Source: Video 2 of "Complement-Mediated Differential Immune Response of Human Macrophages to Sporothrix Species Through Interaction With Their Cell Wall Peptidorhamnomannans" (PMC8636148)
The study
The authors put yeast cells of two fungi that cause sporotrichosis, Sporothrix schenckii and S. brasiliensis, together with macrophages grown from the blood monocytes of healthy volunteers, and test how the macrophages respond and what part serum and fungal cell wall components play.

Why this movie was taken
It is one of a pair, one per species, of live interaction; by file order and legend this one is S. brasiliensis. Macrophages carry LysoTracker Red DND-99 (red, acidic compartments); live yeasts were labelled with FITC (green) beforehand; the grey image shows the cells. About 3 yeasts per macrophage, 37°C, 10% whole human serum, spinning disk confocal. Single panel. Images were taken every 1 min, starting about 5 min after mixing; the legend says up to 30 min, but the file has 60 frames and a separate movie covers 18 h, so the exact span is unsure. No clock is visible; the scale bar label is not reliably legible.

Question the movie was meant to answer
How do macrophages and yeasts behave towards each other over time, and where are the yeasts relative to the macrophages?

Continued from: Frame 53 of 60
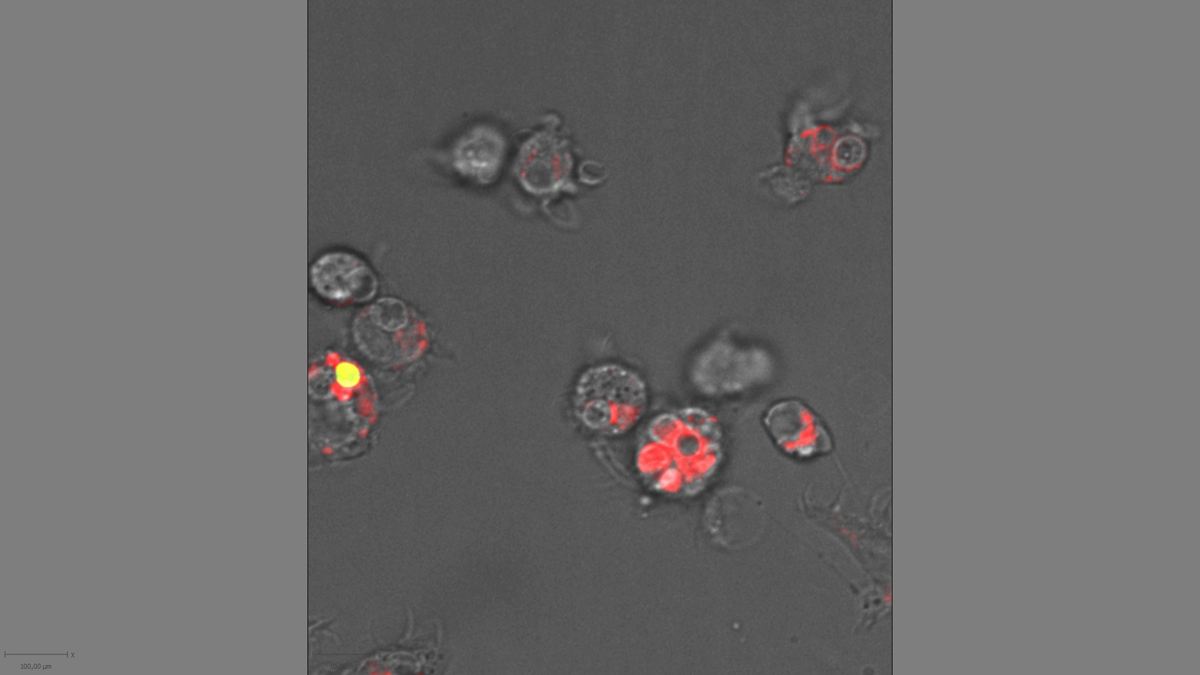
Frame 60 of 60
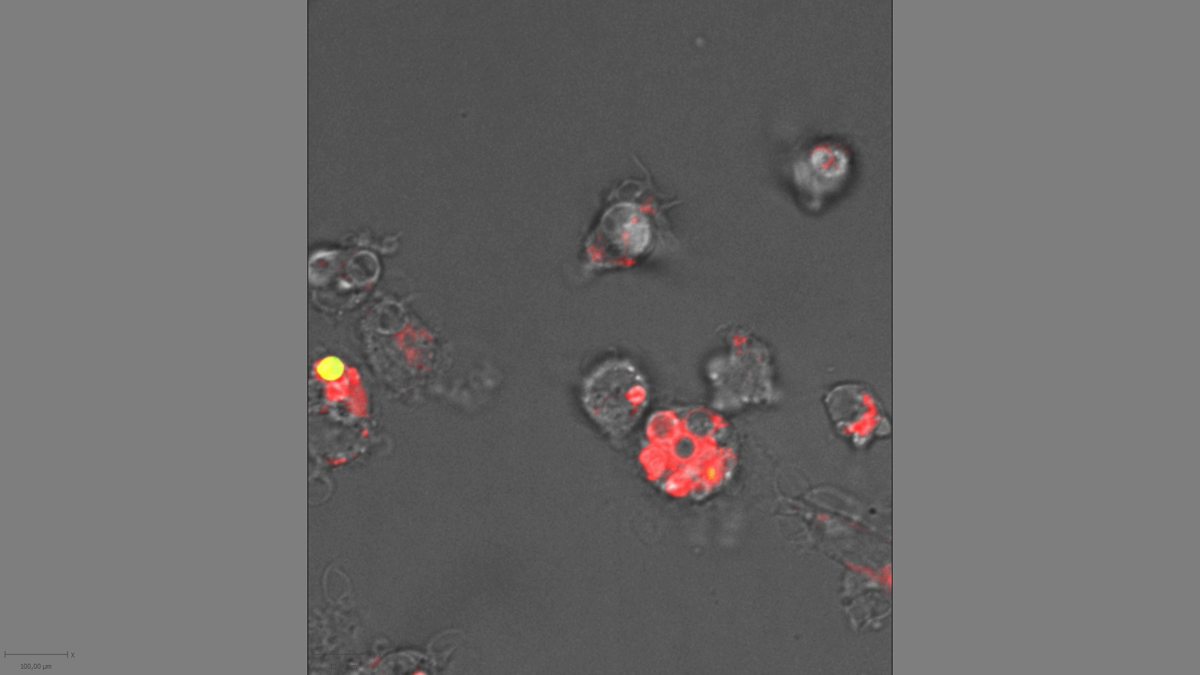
The multiply loaded macrophage ends the movie with its cargo packed into acidic compartments. LysoTracker now fills most of the space between and across its bodies and edges a dark one near its upper margin, while another keeps a dark centre. Sustained proton pumping and lysosome fusion would explain this. Its FITC-positive speck returns within two frames and persists, consistent with labelled wall fragments, or the edge of a yeast, in or beside an acidic compartment; digestion is not shown.

Beside it, the central macrophage's LysoTracker patch abruptly becomes a compact, rounded compartment in the last two frames, perhaps by lysosome clustering or fusion. The upper macrophage's rim recurs around the same granular body, supporting a phagolysosome.

The travelling pair moves toward this cluster and comes to overlap within one outline; stacking is likelier than fusion. The filled yeast remains evenly positive for both FITC and LysoTracker at the edge of the acidic mass. That persistence fits a yeast that has taken up dye inside an acidic compartment and may be dead, though neither enclosure nor death is proven.

No clearly free FITC-bright yeast remains in view, and no macrophage visibly bursts, but viability and killing cannot be judged.

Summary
Human macrophages find *Sporothrix* yeasts by probing and crawling, pull them in, and gather acidic compartments around the cargo. Receptor binding, actin-driven cup closure and lysosome fusion probably underlie these steps but are not labelled here. Times assume one frame per minute from about 5 min after mixing; fast cell movements suggest the real intervals may be longer.

At frame 1 (5 min), two yeasts already touch a three-macrophage cluster and one is free. At frames 15–18 (19–22 min), a macrophage reaches a joined pair and holds it at its edge, still FITC-bright. By frames 21–23 (25–27 min), a cell packed with FITC-free bodies and LysoTracker occupies that site and catches another yeast; it is probably the captor's acid-rich neighbour rather than the captor. By frame 33 (37 min), LysoTracker borders several of these bodies. At frames 39–60 (43–64 min), rims thicken and signal fills much of the cell, though at least one body keeps a dark centre. Two captured FITC-filled yeasts become LysoTracker-positive, one within about two frames (frames 33–36) and one mainly over frames 41–53. Other macrophages stay mobile with no visible yeast. None visibly bursts.

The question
The movie answers this partly. Macrophages actively approach, capture and probably engulf yeasts, and a loaded one keeps capturing. Yeasts are at first free or at macrophage margins (frames 1, 15–18), then within macrophage outlines (frames 19–23), and later probably in acidic compartments (frames 33–60). The yeasts show no obvious response beyond having buds, which were probably mostly formed before labelling.

A single plane cannot separate inside from above or below. Many rimmed bodies lack FITC, so their identity as yeasts is inferred. FITC loss is not a pH signal here: a free yeast lost it for one frame and regained it (frames 7–9), and the companion movies include free yeasts with no visible FITC. Cells and yeasts also enter, leave and change focus, which limits tracking. Killing, digestion and any species difference cannot be judged.

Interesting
1. Uptake looks very unequal: one macrophage holds several bodies while neighbours show none. This could reflect earlier or chance contact, differing receptor levels, or engulfment priming further uptake. I am moderately sure of the inequality, but not its cause. Count internal yeasts per cell in three dimensions, compare with random expectation, and stain for CR3 and lectin receptors.

2. Compartments within that macrophage differ: some are rimmed, some filled and one dark-centred at frame 60. Yeasts may arrive at different times, or some may resist maturation; some bodies may be vacuoles. In *Candida glabrata*, phagosomes with live yeasts stay poorly acidified while those with killed yeasts acidify (PMC4006850). I am fairly sure of the difference. Track each phagosome with LAMP1 and a ratiometric pH dye, using live and killed yeasts.

3. FITC-filled yeasts gain LysoTracker only after capture (frames 33–36 and 41–60). Free filled yeasts just as bright show none, so bleed-through is unlikely. They may be damaged cells that take up dye inside acidic phagosomes; in *Candida*, such dye entry marks death (PMC11482207). Overlying lysosomes remain possible, and saturated FITC hides any quenching. I am fairly sure of the gain, less of its meaning. Use z-stacks, an outside-only yeast stain, a viability dye and a pH-insensitive wall label.

